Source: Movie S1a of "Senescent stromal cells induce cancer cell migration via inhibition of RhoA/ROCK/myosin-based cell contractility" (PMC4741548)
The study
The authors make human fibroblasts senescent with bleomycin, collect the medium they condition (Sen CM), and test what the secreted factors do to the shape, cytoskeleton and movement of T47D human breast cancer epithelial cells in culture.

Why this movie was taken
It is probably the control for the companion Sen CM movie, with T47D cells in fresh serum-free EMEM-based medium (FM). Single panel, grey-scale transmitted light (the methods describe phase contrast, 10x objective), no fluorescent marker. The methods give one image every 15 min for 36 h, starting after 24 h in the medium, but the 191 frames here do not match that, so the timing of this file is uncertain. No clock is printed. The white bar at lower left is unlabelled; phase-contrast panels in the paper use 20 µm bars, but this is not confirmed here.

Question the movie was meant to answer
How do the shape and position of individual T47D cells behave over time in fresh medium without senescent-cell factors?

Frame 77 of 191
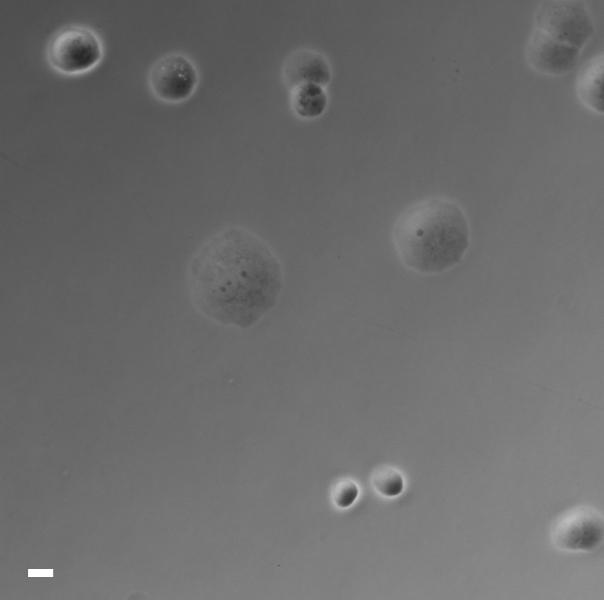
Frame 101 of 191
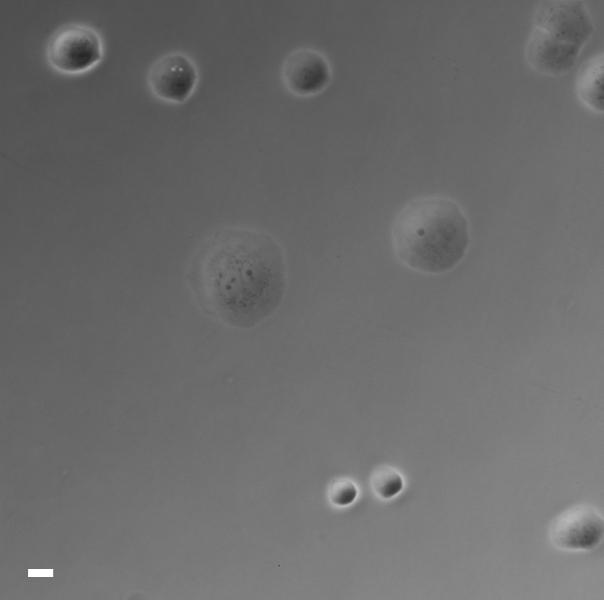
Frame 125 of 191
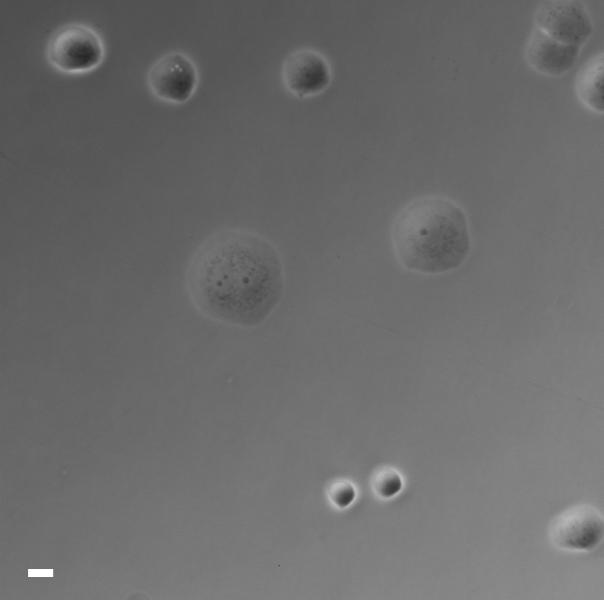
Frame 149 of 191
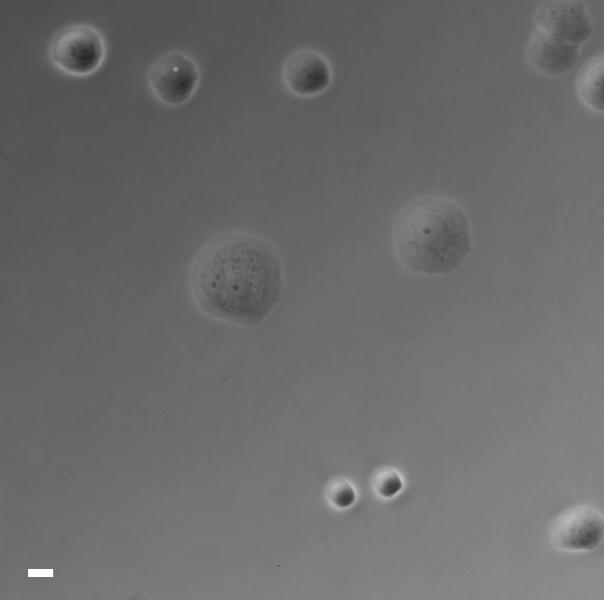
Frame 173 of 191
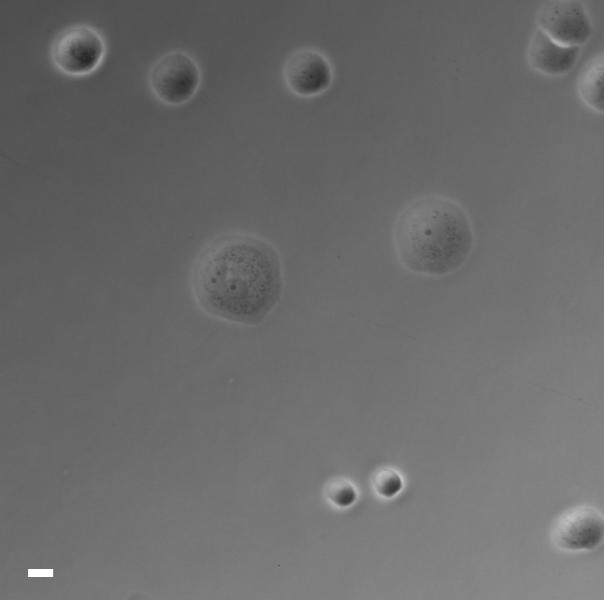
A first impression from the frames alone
Two nuclear lobes slide round each other while the cell outline stays still. Seen: one lobe holds two dark spots and the other one larger spot. The line from the pair to the single spot turns clockwise by about 70 to 80 degrees, while the pair keeps its spacing and shows little net tilt. The outline and the blunt lower-right bulge do not turn. Established: nuclei can rotate in stationary cells through microtubule motors or actin flow, and dark phase spots are often nucleoli. Inference: these are two nuclei, or a flexibly joined bilobed nucleus, with one orbiting the other, so single-nucleus rotation is not enough. Slow orbiting inside an unpolarised control cell is not addressed by the study.

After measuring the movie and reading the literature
Two nuclear lobes shift inside a stationary cell
In one flat, stationary breast cancer cell, what look like two nuclei (or two lobes of one nucleus) slowly swing about 75 degrees round each other while the cell edge stays in place.

This rests on one cell in one movie, and no label shows where the nuclear boundaries are. No test of the cause succeeded.

The central flat cell, probably a control T47D cell in fresh medium, carries three dark spots that look like nucleoli: a close pair on one side and one larger spot on the other. I followed them in every frame from 37 to 191. Between frames 73-81 and 183-191, the line from the pair to the single spot swings 76 degrees clockwise. The pair ends only 4 degrees from its starting tilt, though it wavers by up to 20, and keeps its spacing (8.6 versus 8.8 px). Noise is about half a pixel and drift at most 0.3 px. From frame 105 the outline does not turn by more than 4 degrees, although it shrinks slightly; before that it ruffles.

The first reader's description holds, with two corrections. Most of the turn starts near frame 95. And it is not an orbit of one body round a fixed one: both move clockwise about the cell centre, 123 degrees for the single spot and 53 for the pair, and the gap widens to 27 px before closing to 20 px.

A single rigid nucleus cannot do this in the image plane (4.5 px misfit against 0.36). Rolling would need depth changes of about 18-20 px while all spots stay sharp, unlikely in a flat cell. By eye, smooth discs surround the single spot and the pair, but texture maps did not outline them. The best reading is two nuclei, or two flexibly joined lobes, moving past one another. One deforming nucleus remains possible.

Clockwise nuclear rotation with circulating cytoplasm is reported in isolated, round Caco-2 carcinoma cells. The sense matches, but here the pair has no net spin, and my granule-flow measurement failed its control. In bone-marrow stem cells after neural induction, lobed nuclei change position in still cells and bridged double nuclei form. What is left as new is only the measured relative turn in one T47D cell.

None of five other movies showed the event, but they were checked by eye and none offered a comparable two-lobed flat cell. The source paper does not report or plot such motion in the text passages, Figures 1-6 and supplement legends I checked; supplementary figure images were not viewed. Two fixed fresh-medium cells in Figure 6 have curved or notched nuclei. The movie's time scale is unknown, so no speed can be given.

Verdict: a real, modest, single-cell event, a new case of known nuclear repositioning.

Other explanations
1. One rigid nucleus rotating in plane: rejected; 4.5 px rms residual versus 0.36 px between adjacent windows. About 2%.
2. One nucleus rolling out of plane: A-B goes from 29.0 to 20.7 px and A-C from 17.5 to 24.8 px, which for a rigid body needs depth changes of at least about 20 px and 18 px (about 14-16 µm if the 25-px bar is 20 µm, unconfirmed), in a flat cell whose three spots stay sharp. No z-stack exists. About 5%.
3. Nucleoli moving inside one large nucleus, or one nucleus deforming without distinct lobes: would need about 20 px travel with the pair kept locked; the discs seen by eye argue against, but their edges were not measured. About 12%.
4. Spots are vacuoles or granules, not nucleoli: they persist with near-constant pair spacing for over 150 frames; not excluded without a label. About 3%.
5. Drift, splice or focus artefact: drift 0.3 px or less; no large jump in frame-to-frame difference. Rejected.
6. Cause only: bulk clockwise circulation carrying both bodies. For: both move clockwise, and an unmasked inner ring shifted 1-10 deg per 10 frames with zero or -1 at the rim, but that ring includes the spots. Against: the pair axis does not turn, and masked block matching gave small, mixed values and failed its synthetic-rotation control. Undecided.

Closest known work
Nearest for lobed nuclei: PMC10848534 (opened, passages): human bone-marrow stem cells after neural induction; lobed nuclei change position in non-migratory cells while cell projections stay put, and two nuclei joined by a bridge form. Same: lobed or double nuclei repositioning in a still cell. Differs: induced stem cells, no measured relative rotation in the passages read.
Nearest for rotation: PMC12387757 (opened, passages): isolated circularly spread Caco-2 carcinoma cells without net migration show clockwise nuclear rotation of about 50 deg/h with cytoplasm circulating the same way, measured from the line between two nucleoli. Same: isolated flat epithelial carcinoma cell, clockwise sense. Differs: single nucleus turning; here two bodies slide past each other by 76 deg with no net spin of the pair.
PMC2669054 (opened, passages): multinucleate sarcoma cells arise by failed cytokinesis in time-lapse; a possible origin for two nuclei, no rotation found.
PMC6432717 (not opened, abstract only): epithelial cells on isotropic islands keep a circular actin pattern; background only.
Left as new: only the measured relative turn of two lobes in one T47D cell.

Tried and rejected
Automatic gradient segmentation of the cell was unstable (area jumped from about 8,800 to 3,000 px) and was replaced by a polar edge trace. A first spot tracker merged the pair after frame 95 and was discarded. Texture and temporal-variance maps did not outline the nuclei cleanly. Short-lag ring correlation gave zero shift at 2-deg steps, too coarse for this speed; longer lags gave 1-10 deg clockwise per 10 frames in the ring that contains the spots and zero or -1 at the rim. Masked block matching recovered added rotations of +4, -4 and 0 deg as +5.3, -1.1 and +2.6 in the inner ring, so it was not used as evidence; its innermost ring even ran anticlockwise in frames 130-150. Searches for rotating nuclei in binucleate cells gave no direct match.

